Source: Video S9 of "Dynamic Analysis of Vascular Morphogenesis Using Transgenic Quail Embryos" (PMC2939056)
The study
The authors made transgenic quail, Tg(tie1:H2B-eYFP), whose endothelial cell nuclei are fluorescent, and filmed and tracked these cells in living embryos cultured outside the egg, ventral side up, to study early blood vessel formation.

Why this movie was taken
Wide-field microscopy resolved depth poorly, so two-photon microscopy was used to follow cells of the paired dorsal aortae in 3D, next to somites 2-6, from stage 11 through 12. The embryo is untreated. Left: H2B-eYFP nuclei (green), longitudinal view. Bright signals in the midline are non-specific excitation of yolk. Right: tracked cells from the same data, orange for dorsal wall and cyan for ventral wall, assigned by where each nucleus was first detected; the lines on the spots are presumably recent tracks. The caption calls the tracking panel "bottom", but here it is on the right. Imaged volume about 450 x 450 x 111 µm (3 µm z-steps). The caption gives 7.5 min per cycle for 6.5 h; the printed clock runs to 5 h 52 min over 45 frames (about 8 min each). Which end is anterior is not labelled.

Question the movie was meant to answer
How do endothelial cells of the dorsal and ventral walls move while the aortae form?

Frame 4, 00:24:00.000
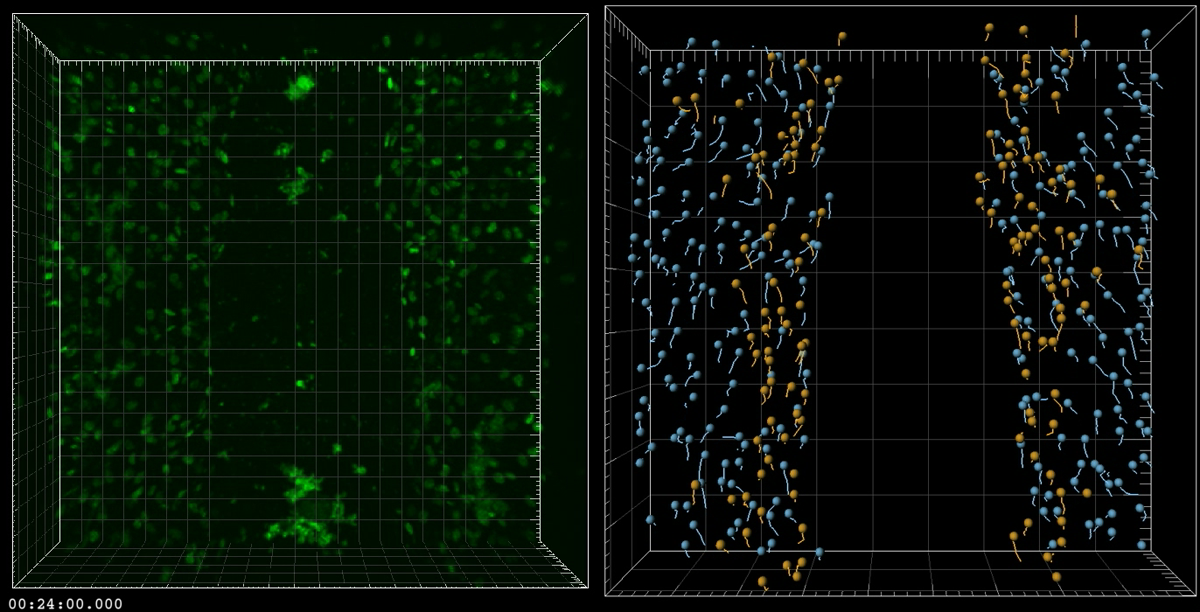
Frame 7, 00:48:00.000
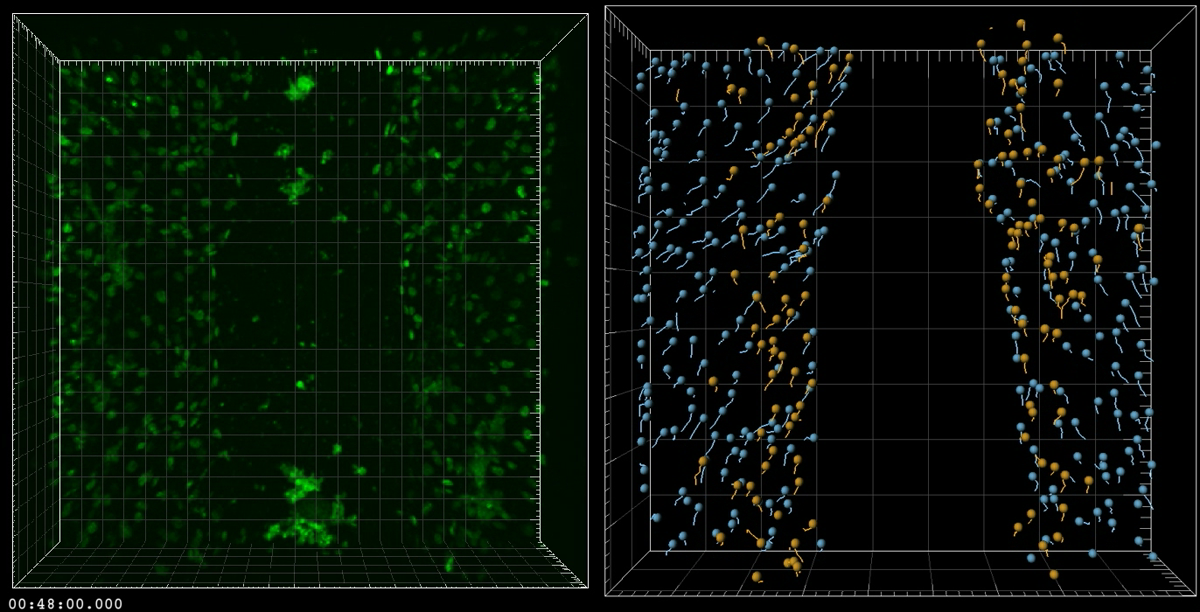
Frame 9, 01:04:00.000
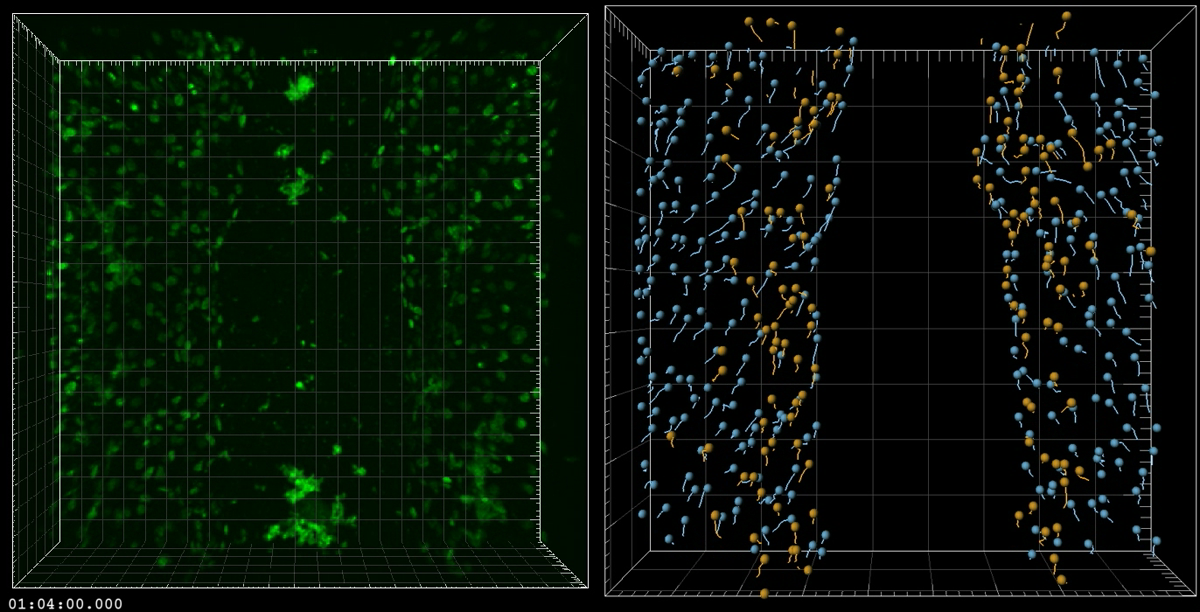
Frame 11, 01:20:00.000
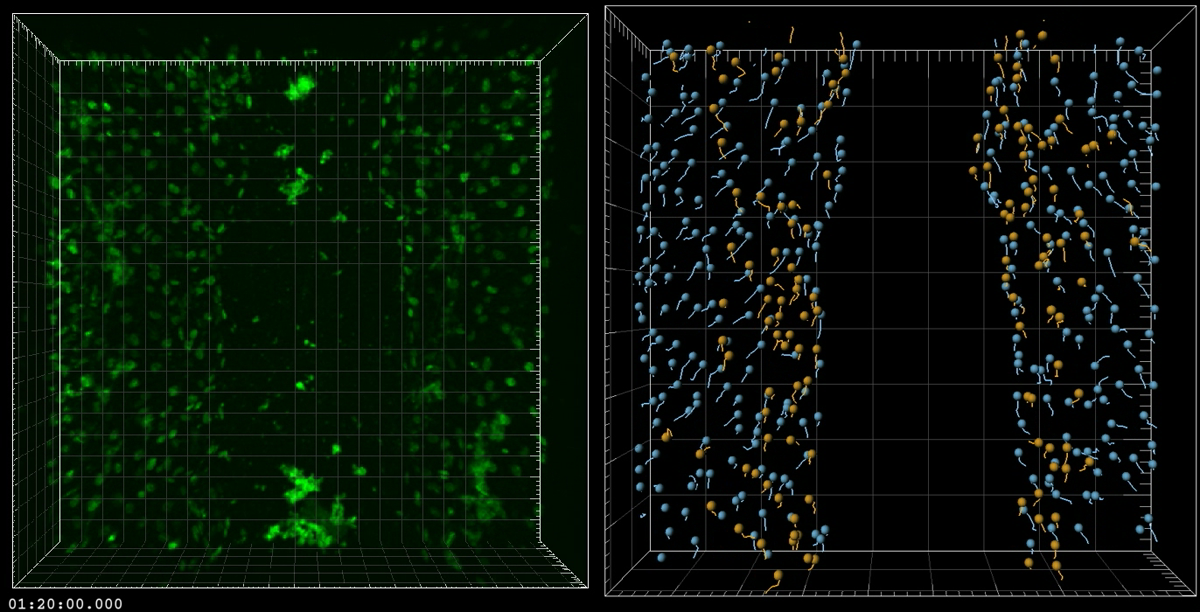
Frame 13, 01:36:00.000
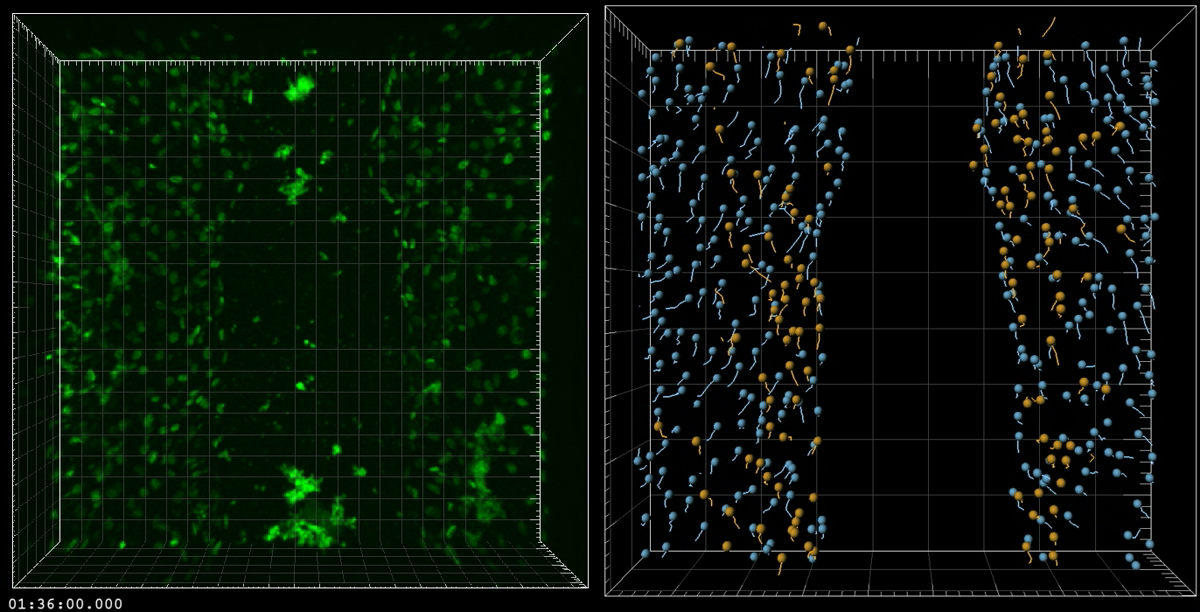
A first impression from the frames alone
Ventral cells appear to converge farther than the border advances, so the excess cells need a destination. From the notes' measurements, ventral cells converge at about 2 µm per frame, which would add up to roughly 80-90 µm over the film if sustained. The mid-length gap narrows by about 70 µm, or about 35 µm per side if shared equally. Edge cells also move less medially than cells behind them. Inference: ventral cells must pack more densely, intercalate lengthwise, leave along the vessel axis or climb out of the ventral plane. The lateral ventral field stays populated, suggesting resupply from the plexus, newly detected cells or proliferation. The contribution of each route is unknown.

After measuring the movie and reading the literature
Belly-side aorta cells outrun the advancing edge
In the forming quail aorta, most tracked belly-side wall cells moved toward the midline faster than the vessel's inner edge; they fill the ground it gains, pack a little closer, move on headward and partly turn up into the inner wall, a turn the authors already describe.

The paired dorsal aortae of the quail embryo form as flat sheets of endothelial cells curl into tubes and draw toward the midline. The first reader noticed ventral cells seeming to travel inward farther than the vessel's inner border, and asked where the surplus goes.

Three limits come first. The movie gives no depth coordinate, so flux out of the ventral plane could not be measured directly. Divisions, lengthwise intercalation and driving force were not tested. And a climb tracked in the transverse movie was significant on one side only.

The observation itself holds. Of long ventral tracks starting behind the border, 79 of 94 on the left and 66 of 69 on the right outran it, even when the border was followed along the cell's anterior path. Edge cells did not: 6 of 12 and 5 of 14. Cells move 2.2-2.4 px per frame against 1.1 for the followed border. Part of the apparent excess over the 0.77 px seen at a fixed level is simply that the border slopes.

A budget in projection accounts for the cells. Over the film 42 (left) and 32 (right) enter the medial strip from the side, a net 12-13 leave anteriorly and 22-24 stay, with residuals of -5±8 and +2±7. Much of that gain fills new ground as the border advances. Ventral density also rose about 22% on both sides, correcting my first reading, and the strip's surplus beyond that was uneven: 3 cells left, 12 right.

Do some climb? In the transverse movie visible ventral-origin nuclei above the plane at the medial wall go from none to about seven per side, while the middle of the sheet stays near zero. Yet the same count also rises at the lateral edges. Tracks show climbing on the right, 14 of 51 rising against 1 falling, but not convincingly on the left, 4 of 38 against 2. So packing and axial outflow alone are unlikely, not excluded by my measurements. One further movie, S7, repeats ventral medial motion over a near-static dorsal layer in some windows; S8 could not be measured.

The source paper already supplies the destination. Its Figure 5 and text say lateral cells enter the ventral wall, move medially as if pushed, redirect dorsally near the midline and intermix with dorsal cells, all moving rostrally. I found no numerical budget there, nor in the related bird and mouse passages I opened.

Verdict: a real observation in one embryo, whose answer is drawn in the source paper; only modest numbers are added.

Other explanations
1. Packing plus axial outflow alone, no climb. Needs a climb test: passed on the right (14 of 51 rising against 1), not significant on the left (4 of 38 against 2). The projected budget cannot exclude it. The published 3D tracks speak against it. About 8%.
2. Mean inflated by short tracks: long tracks keep the excess. About 2%.
3. Sloped border plus anterior travel: true in part, raising border speed from about 0.77 to 1.12 px/frame against 2.2-2.4 for cells. Contributor, not sufficient.
4. Perspective: nuclei rising toward the viewer shift outward by an estimated few px over the climb; inferred, not measured. May slow apparent edge cells.
5. Local proliferation as a large net source: residuals -5±8 and +2±7 do not need it, but several divisions, or divisions balanced by losses, remain possible; divisions were not counted. New tracks cluster at the lateral volume edge (49 L, 46 R), which fits inflow or late detection.
6. Medial cyan in S10 is late-detected, mis-coloured dorsal cells rather than climbers: not excluded on the left, where tracks show no net rise; unlikely on the right.

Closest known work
PMC2939056 (source, opened) is nearest: same embryo, same lateral inflow, medial stream, dorsal turn, intermixing and rostral motion. Left over: only the numbers (share of cells outrunning the border, projected budget, density rise).
PMC7717972 (passages opened): avian review; vessels move to the midline, somite-derived cells form the roof and splanchnic cells the floor; no cell flux in those passages.
PMC7986287 (passages opened): mouse, live 3D paths of Tal1-positive cells into the dorsal aortae; different species, no wall-by-wall budget in those passages.
PMC5400512 and PMC8863375: only the search openings read; avian angioblast entry and zebrafish midline migration.

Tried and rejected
Withdrawn from my first draft: "field density roughly constant" (it rose about 22%) and "9-10 surplus cells per side matching the climbers" (direct calculation gives 3 L and 12 R). Colour-area counts in S10 replaced by spots. First linker replaced; the speeds by colour come from the first. One-frame correlation in S7/S8 locked at zero because the moving projection repeats old positions; its known-shift control does not mimic that. Lag 4: S7 ventral +2.5/+3.2 and -3.2/-2.2 px at y 300, dorsal near 0, but most other windows small; S8 near zero throughout, and with no positive control for that smear it is not counted as absence. Divisions not counted.

